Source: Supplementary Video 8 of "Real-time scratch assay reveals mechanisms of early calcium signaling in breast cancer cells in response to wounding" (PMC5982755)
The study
The authors scratch confluent monolayers of human breast cells with a motor-driven, blunt glass pipette during confocal imaging, and test what controls intracellular calcium in cells at the wound edge and in cells farther away.

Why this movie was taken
It is part of the drug tests on MCF-7 breast cancer cells. The cells were incubated for 10 min with 10 µM AR-C 118925XX, a selective competitive antagonist of the P2Y2 purinergic (ATP/UTP) receptor, which stayed in the medium. Left: Fluo-4, a cytosolic calcium dye (green, brighter when calcium rises). Right: transmitted light image of the same field; the large dark shape is the glass pipette, moved along the horizontal axis to make the scratch. 10x objective, 200 frames, 2 s apart; the printed clock (minutes:seconds) runs from 00:00 to 06:38. Scale bars 200 µm.

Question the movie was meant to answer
With P2Y2 receptors blocked, does calcium change after a scratch, and if so where and for how long?

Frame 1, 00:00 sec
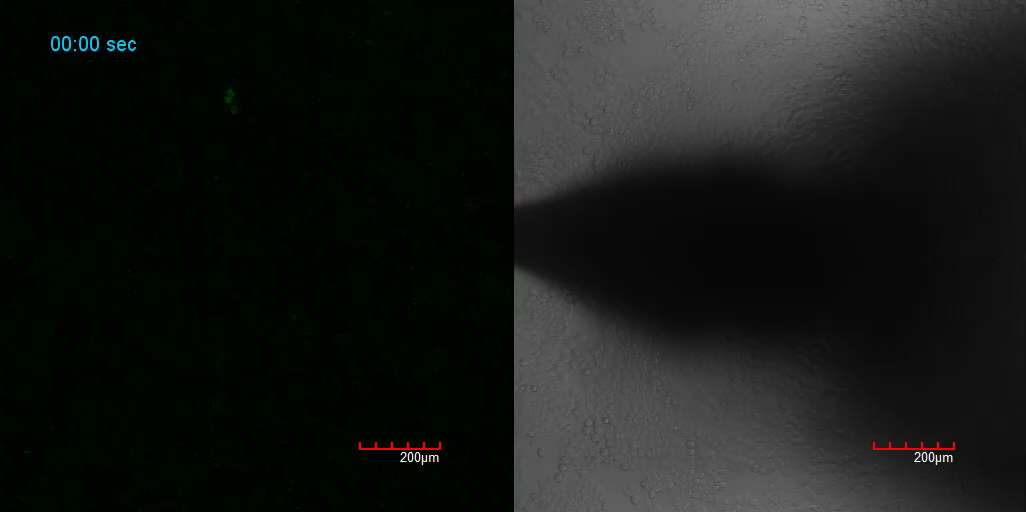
The system is a nearly confluent sheet of MCF-7 breast cancer cells, which normally keep cytosolic calcium near 100 nM by pumping it out across the plasma membrane and into the ER. In other epithelia, a scratch disturbs this in two ways. Torn or stretched cells at the edge take in calcium directly, while broken cells spill ATP and UTP. These nucleotides diffuse to intact neighbours and bind P2Y2, which acts through Gq and phospholipase C to make IP3 and open ER calcium stores. Gap junctions can also pass IP3 or calcium from cell to cell. With AR-C 118925XX probably blocking P2Y2, the experiment asks how much of the response needs that receptor: a surviving rise at the edge would point to direct injury or other receptors, and a lost distant wave would implicate P2Y2.

The sheet is now at rest. Fluo-4 is barely above background almost everywhere, so cytosolic calcium is low and the mounted pipette has set off no visible response. One small cluster of cells is brighter, perhaps from spontaneous activity, poor health or heavier dye loading. In transmitted light the sheet is interrupted only by natural bare patches, with no scratch visible, although the pipette's shadow hides the cells along its path.

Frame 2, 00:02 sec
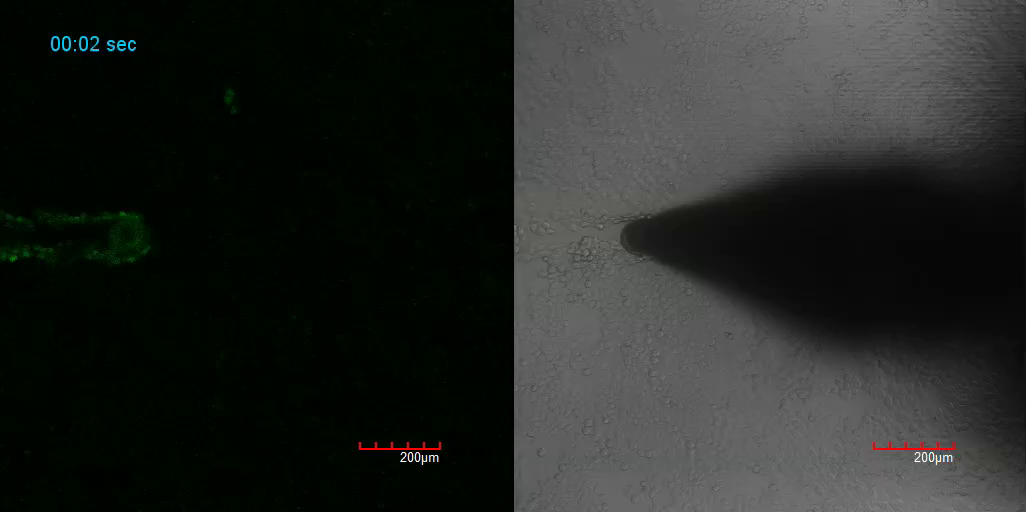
The pipette is now tearing a lane through the sheet, and calcium rises at once in the cells it passes. Fluo-4 brightens along both margins within one 2 s interval. That speed suggests calcium entering from the medium, through ruptured membrane or stretch-activated channels, though fast store release cannot be excluded. The bright ring at the blunt tip is not safe evidence of a response, because in the same study a similar ring rides on the pipette when calcium signalling has been abolished.

Between the margins the tissue is dark, partly because cells have been removed. However, some displaced cells have already rounded up and piled into a heap beside the lane, and these hardly fluoresce. They have probably lost dye through torn membrane, or lie above the focal plane.

The response is confined to roughly one or two cell rows beside the lane, and the sheet beyond is still at rest. Injury at the edge therefore raises calcium despite the probable P2Y2 block. The silence farther out says little yet, since released ATP needs seconds to diffuse and act. The earlier bright cluster is unchanged, so it is unrelated to the scratch.

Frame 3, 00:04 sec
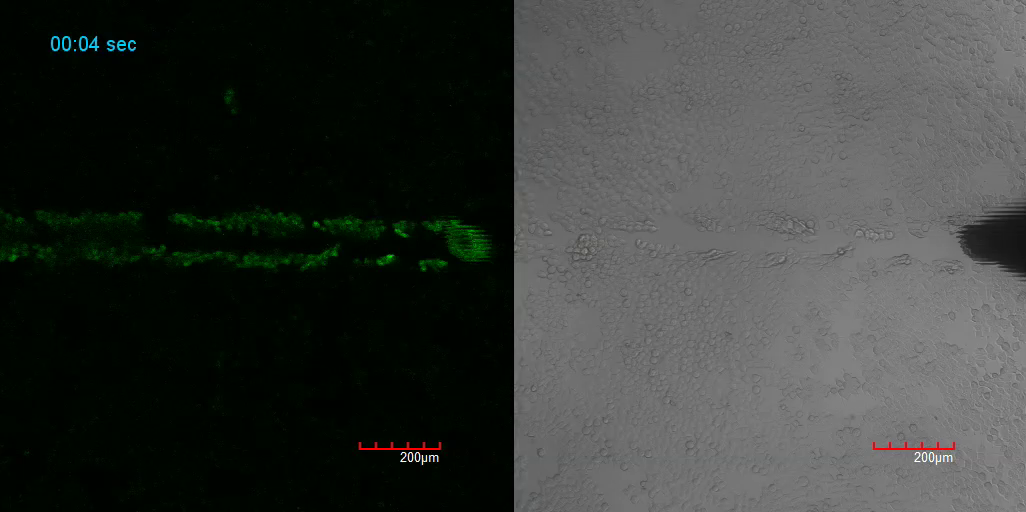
The pipette has extended the wound across most of the field, moving at roughly 0.4 mm per second, and the cells along both new margins have raised their calcium within this single 2 s interval. Fluo-4 forms two narrow bands, roughly two or three cells deep. The near-immediate onset again favours direct injury, with calcium entering through torn membrane or mechanosensitive channels. The glow riding on the tip cannot be counted as a cell response.

The bands break up toward the tip, where the remaining bright patches match clumps of heaped, stretched cells. The gaps therefore probably mark missing cells rather than unresponsive ones, and some coincide with natural bare patches in the sheet. Along the first-cut stretch the strip between the bands now glows diffusely, where displaced cells lean back into the lane behind the pipette; these are probably badly damaged cells that filled with calcium.

The older wound margin is not clearly broader than the new one, and the outer sheet stays near rest. ATP could diffuse only tens of micrometres in this time, so it is too early to credit the probable P2Y2 block.

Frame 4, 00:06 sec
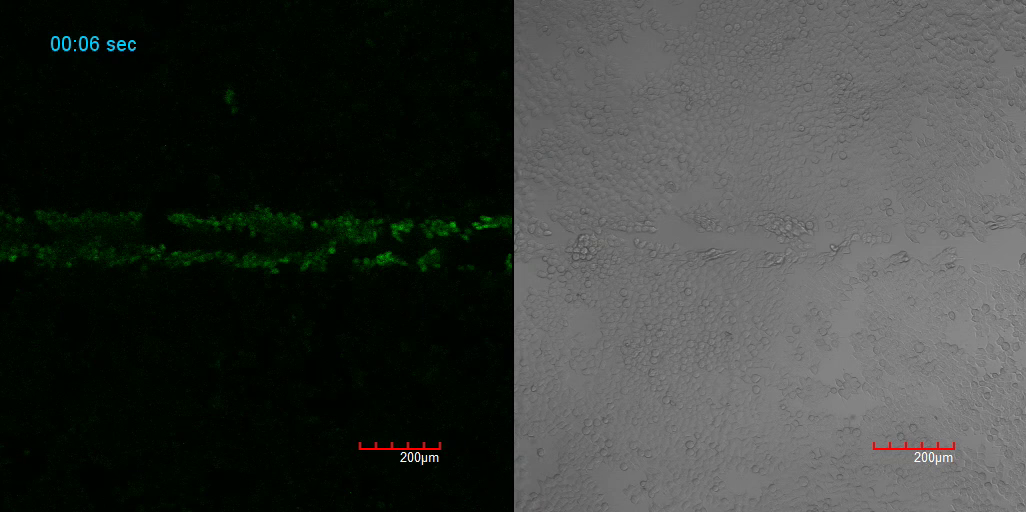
The pipette has left the field and the wound now spans it, yet cells along both margins keep their calcium high. Even the first-cut stretch, wounded about 4 s ago, still shows strong Fluo-4, so the rise outlasts contact with the tool. Calcium is probably still entering through unsealed membrane or open channels, or leaving stores faster than pumps can clear it. The last-cut cells are also bright, and individual cells there stand out more sharply, although part of that may be a focus shift once the pipette's pressure was gone.

The displaced tissue is springing back. A heap on one margin unfolds into the bare lane and nearly touches the opposite margin, bridging the wound at one point, while strings of stretched cells elsewhere shift slightly. This happens within 2 s, so it is probably elastic recoil or settling rather than migration, which takes far longer.

The older bands have not clearly widened, and the outer sheet stays near rest. Released ATP could by now have reached a few further rows, so this begins to fit P2Y2 blockade, but later frames are needed.

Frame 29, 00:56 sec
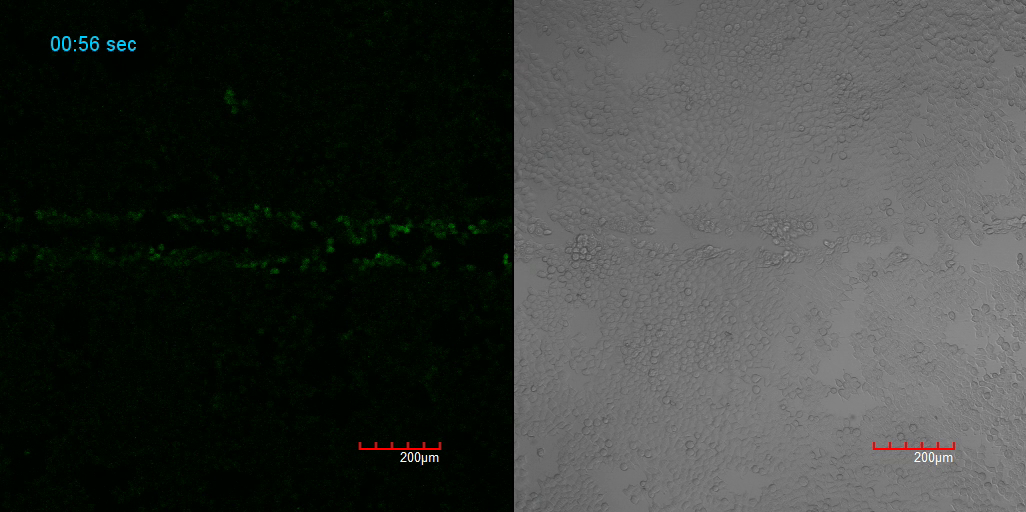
The wound-edge cells are bringing their calcium down, but unevenly. Margin Fluo-4 loses only about a fifth in the first 10 s after the pipette leaves, about half by 00:40 and nearly 60% by 00:56, so the bands break into scattered bright cells. Many edge cells have probably resealed or closed their entry channels, letting pumps clear the load. Parts of the heaps, flaps and cells leaning into the lane instead fade to the level of the resting sheet or below, probably because ruptured cells lose dye. Bleaching is unlikely, because the distant cluster has not faded.

A weak rise now spreads outward. Fluo-4 in intact cells roughly doubles near the wound and rises less farther out, reaching its half-way point at about 00:16 some 100 µm from the edge and 00:36 some 300 µm away. The cell-free patches do not brighten, so this is not leaked dye. The delay and fading fit nucleotides spreading by diffusion. In the same study's untreated scratch, cells out to roughly 250 µm flash several-fold within about half a minute. P2Y2 blockade therefore fits as the cause of a greatly weakened wave, with the remainder coming from incomplete competitive block or other receptors. One isolated outer cell starts a clear transient of its own at about 00:50.

The recoiled heap now bridges the lane at one point, and stretched margin cells are rounding up.

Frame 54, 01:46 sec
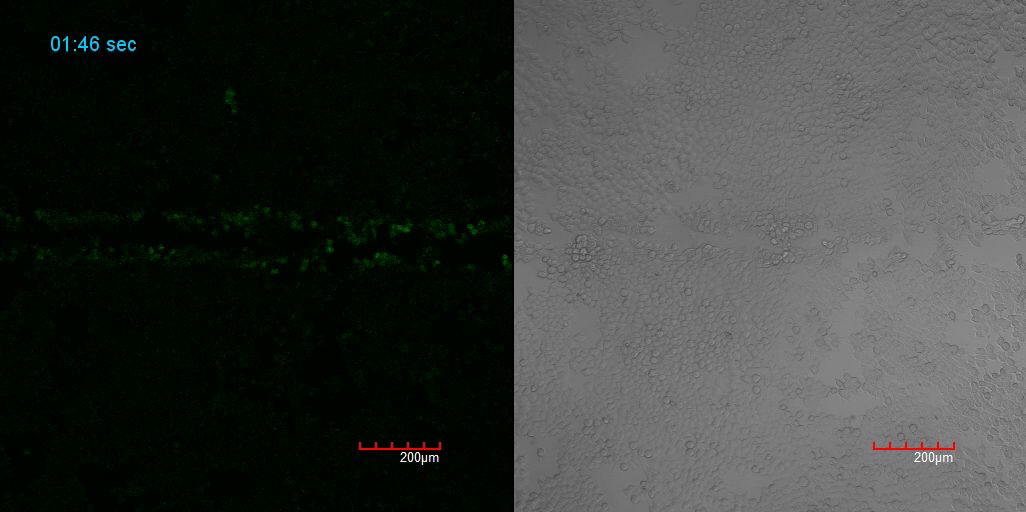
The wound-edge cells are in a slower phase of recovery, and two populations are separating. Margin Fluo-4 falls by about a fifth over these 50 s, and the first-cut stretch has dimmed most, so individual cells stand out there. Most of these cells have probably closed their calcium entry routes and are pumping calcium out. Many of the brightest cells stay lit in the same places more than 90 s after the scratch, mostly along the later-cut stretch; sustained entry through damaged membrane or open channels could hold their calcium high. The distant cluster keeps its brightness, so bleaching or focus drift contributes little to the fading.

The weak outward rise is still passing through the sheet: cells near the wound are already declining, while those roughly 250-400 µm out crest at about 01:35. The outermost cells brighten latest and least. A few isolated outer cells also flash, including one about 100 µm from the edge that rises and falls between about 01:16 and 01:30, without recruiting its neighbours. Such sparse, attenuated signals fit a mostly blocked P2Y2 pathway with a little residual nucleotide response.

The heap still bridges the lane, while strings of margin cells that the pipette had stretched are shortening by several micrometres.

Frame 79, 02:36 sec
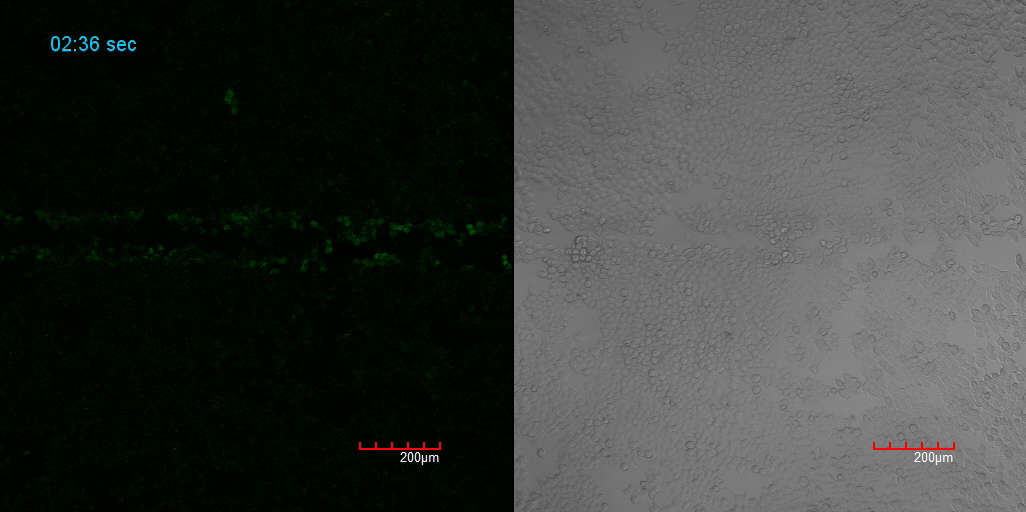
The wound-edge cells keep clearing calcium slowly rather than reaching a plateau: over these 50 s margin Fluo-4 falls by about a seventh, and the same bright cells persist along both margins. In cells that remain bright, calcium entry probably only slightly lags removal by the pumps. A large open tear should let Fluo-4 leak out within minutes, so these cells have probably kept or resealed most of their membrane. That makes sustained entry through channels, or weakened pumping, more likely than a gaping hole. The distant cluster does not dim, so bleaching probably contributes little here.

The weak outward rise is fading: the outer sheet near the wound is subsiding, and only the most distant cells are still near their small crest. No strong delayed wave follows. ATP could by now have diffused a few hundred micrometres, so the main window for a diffusion-driven response has probably passed.

The torn tissue is not at rest mechanically. A flap of stretched cells at the last-cut end draws back by about 7 µm toward its attachment, while cells away from the wound do not move. The flap is probably contracting or recoiling as its cells round up. The wound margins as a whole do not advance.

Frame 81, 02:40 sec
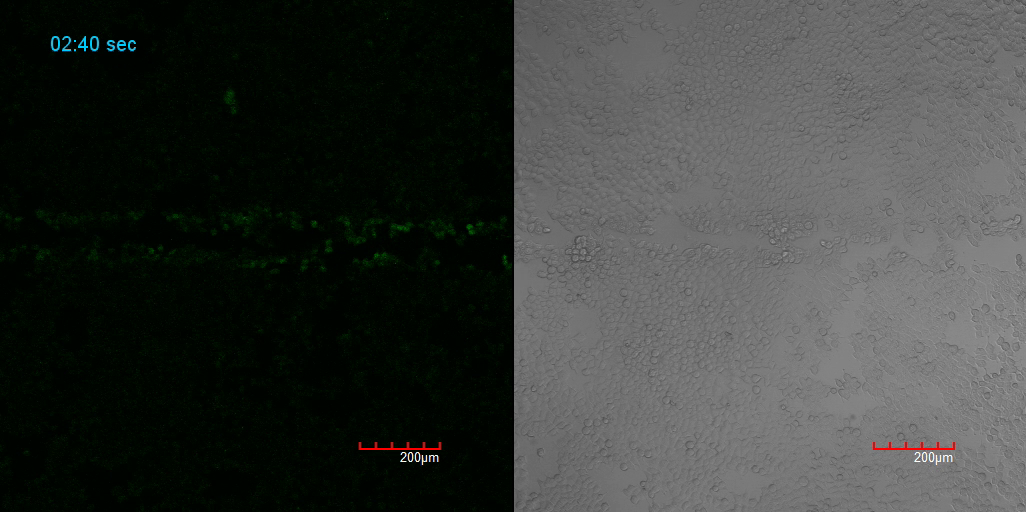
The wound-edge cells did not visibly change over these 4 s: the same cells stay bright along both margins, with no change in Fluo-4 beyond frame-to-frame flicker. None flashes on or shuts off, so the remaining signal looks like a sustained elevation rather than a series of brief spikes, although slower oscillations would not show in so short a stretch. The slow decline seen over the preceding 50 s is too gradual to appear here.

The outer sheet stays near rest, with no late wave leaving the margins, even though their cells still hold raised calcium. High calcium at the edge is therefore not visibly recruiting neighbours now, either through gap junctions or through further ATP release. The early, weak outward rise was probably fed by the burst of nucleotide spilled at the scratch rather than by the margin's lasting calcium. The cells and clumps also keep their positions over so short a time.

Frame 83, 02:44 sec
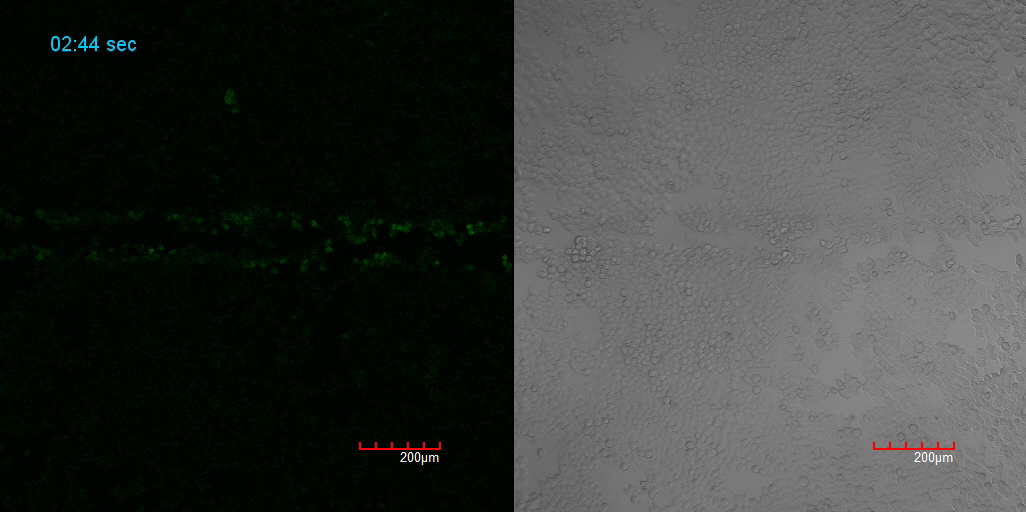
The wound-edge cells did not visibly change over these 4 s. The same cells along both margins keep their Fluo-4 signal, none switches on or off, and no wave enters the outer sheet. Calcium entry and pumping are probably still close to balance, with any net decline too slow to see.

The natural gaps in the monolayer offer a useful internal comparison. Cells bordering these bare patches away from the scratch also have free edges, yet their Fluo-4 stays close to that of the outer sheet. A free edge alone therefore does not seem to keep calcium high. The margin cells' sustained rise more likely comes from their recent mechanical injury, such as damaged membrane or channels left open. The comparison is imperfect, because the gap cells have probably had hours to adapt and are often flatter than the margin cells. It also does not test P2Y2.

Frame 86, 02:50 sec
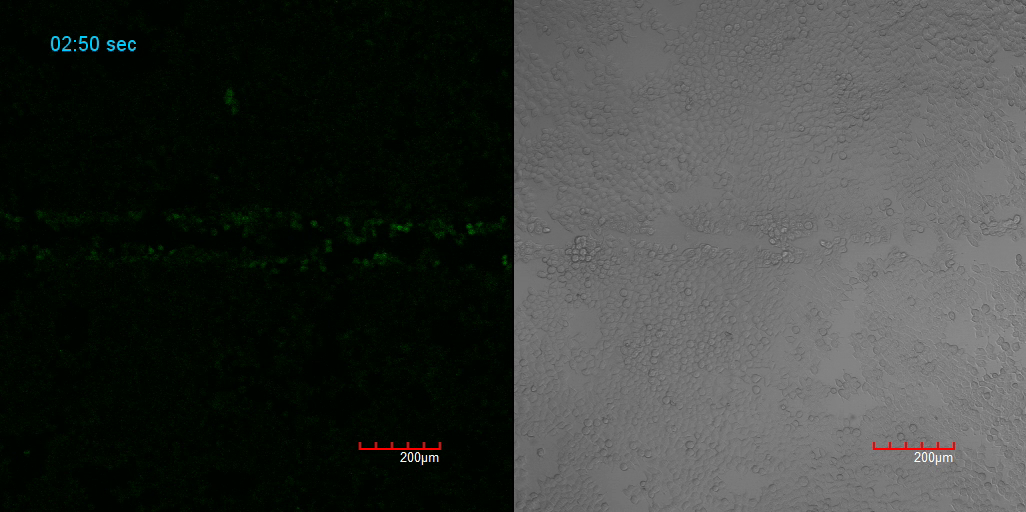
The wound-edge cells did not visibly change over these 6 s beyond frame-to-frame flicker. The same margin cells stay lit by Fluo-4, no new cell joins them, and the outer sheet remains near rest. The heaped, rounded cells also keep their outlines and positions over this short stretch, with no visible swelling, blebbing or detachment at this magnification. The persistent calcium is therefore not accompanied by obvious rapid cell breakdown, although slower damage would not show.

The outer sheet's quiet has a limit. Fluo-4 binds calcium with an affinity of roughly 350 nM, so cells near 100 nM give little signal, and a small rise in a single cell could be lost in the noise of this dim field. The weak rise earlier in the movie showed only when many cells were considered together. The evidence here therefore excludes a large, obvious distant wave, but not a weak or sparse response.

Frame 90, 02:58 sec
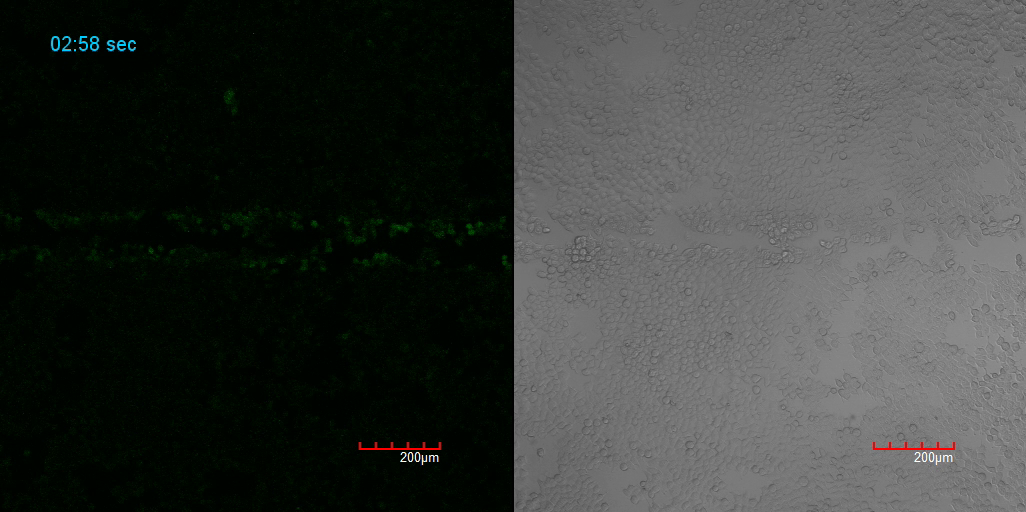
The wound-edge cells did not visibly change over these 8 s. The same margin cells stay lit by Fluo-4, with only frame-to-frame flicker, and no wave enters the outer sheet. Nearly three minutes after the scratch, calcium entry and removal are probably close to balance, with removal slightly ahead.

Comparing the two views shows that rounding and a thicker dye path do not explain the brightness. The large heaped clump on the first-cut stretch is no brighter than the resting sheet, although its cells are tall, while many of the brightest cells lie along ragged, thinner parts of the edge. Heaped cells have more likely lost dye through torn membrane, though some may lie outside the focal plane. Brightness here therefore probably marks injured cells that kept their dye and still hold raised calcium, and a dark heap need not mean recovered calcium. None of this tests P2Y2 directly.

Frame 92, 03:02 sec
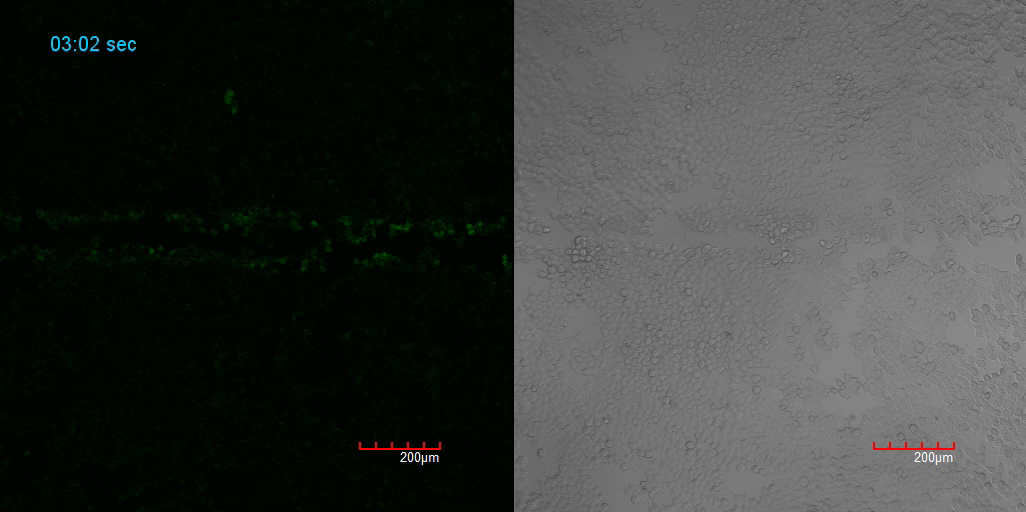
The wound-edge cells did not visibly change over these 4 s. The same margin cells stay lit by Fluo-4, the dim stretches between them only flicker, and the outer sheet remains near rest, so calcium entry and removal are probably still close to balance.

The sharp step between bright margin cells and the resting cells just behind them suggests that the lasting calcium stays within individual injured cells. Calcium is heavily buffered and travels poorly through cytosol, high calcium tends to close gap junctions, and MCF-7 cells have been described as gap-junction deficient [PMC5548912]. Any of these could keep the signal local, whether or not P2Y2 is blocked. They would limit direct cell-to-cell spread but not ATP diffusing through the medium, so nucleotide is the likelier carrier of the weak early rise in the outer sheet. That rise has now largely subsided.

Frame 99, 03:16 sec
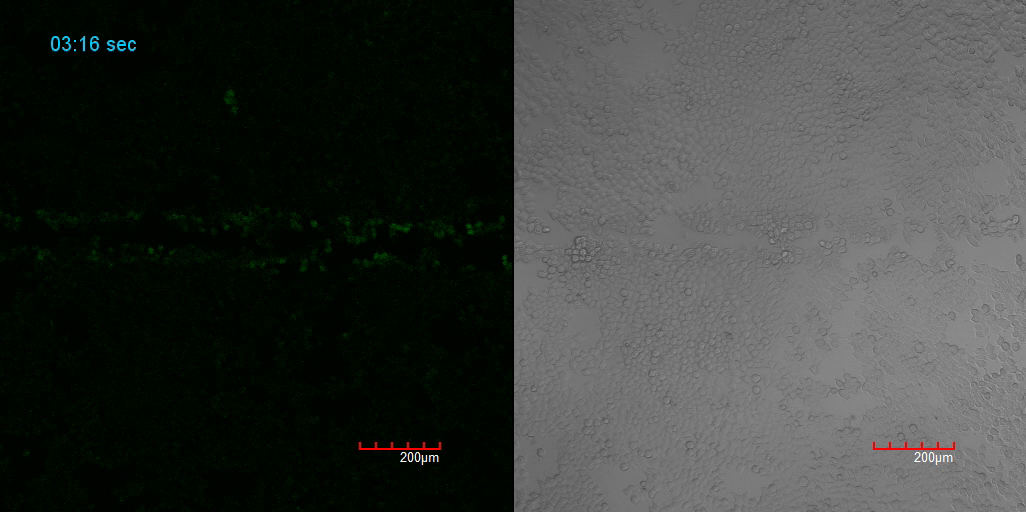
The wound-edge cells did not visibly change over these 14 s beyond a very slow slip. The same margin cells keep their Fluo-4 signal, their flicker is no larger than that between neighbouring frames, and the outer sheet stays near rest.

Together with the preceding notes, the margin has lost only about a tenth of its signal in 40 s, and the brightest cells show no clear rise and fall. Slower oscillations now look unlikely in these cells; in many epithelial cells IP3-driven spikes recur every few tens of seconds. Calcium entry against continued pumping fits better, probably through damage-opened channels or through store-operated channels if the ER was emptied. In the same study, a scratch in calcium-free medium leaves no such persistent margin signal, which supports entry from outside. Impaired pumping could look similar, and a saturated dye would hide spikes, though these cells are well below their initial brightness.

The wound margins have not begun to advance over the lane. The slow decline does not itself test the P2Y2 block.

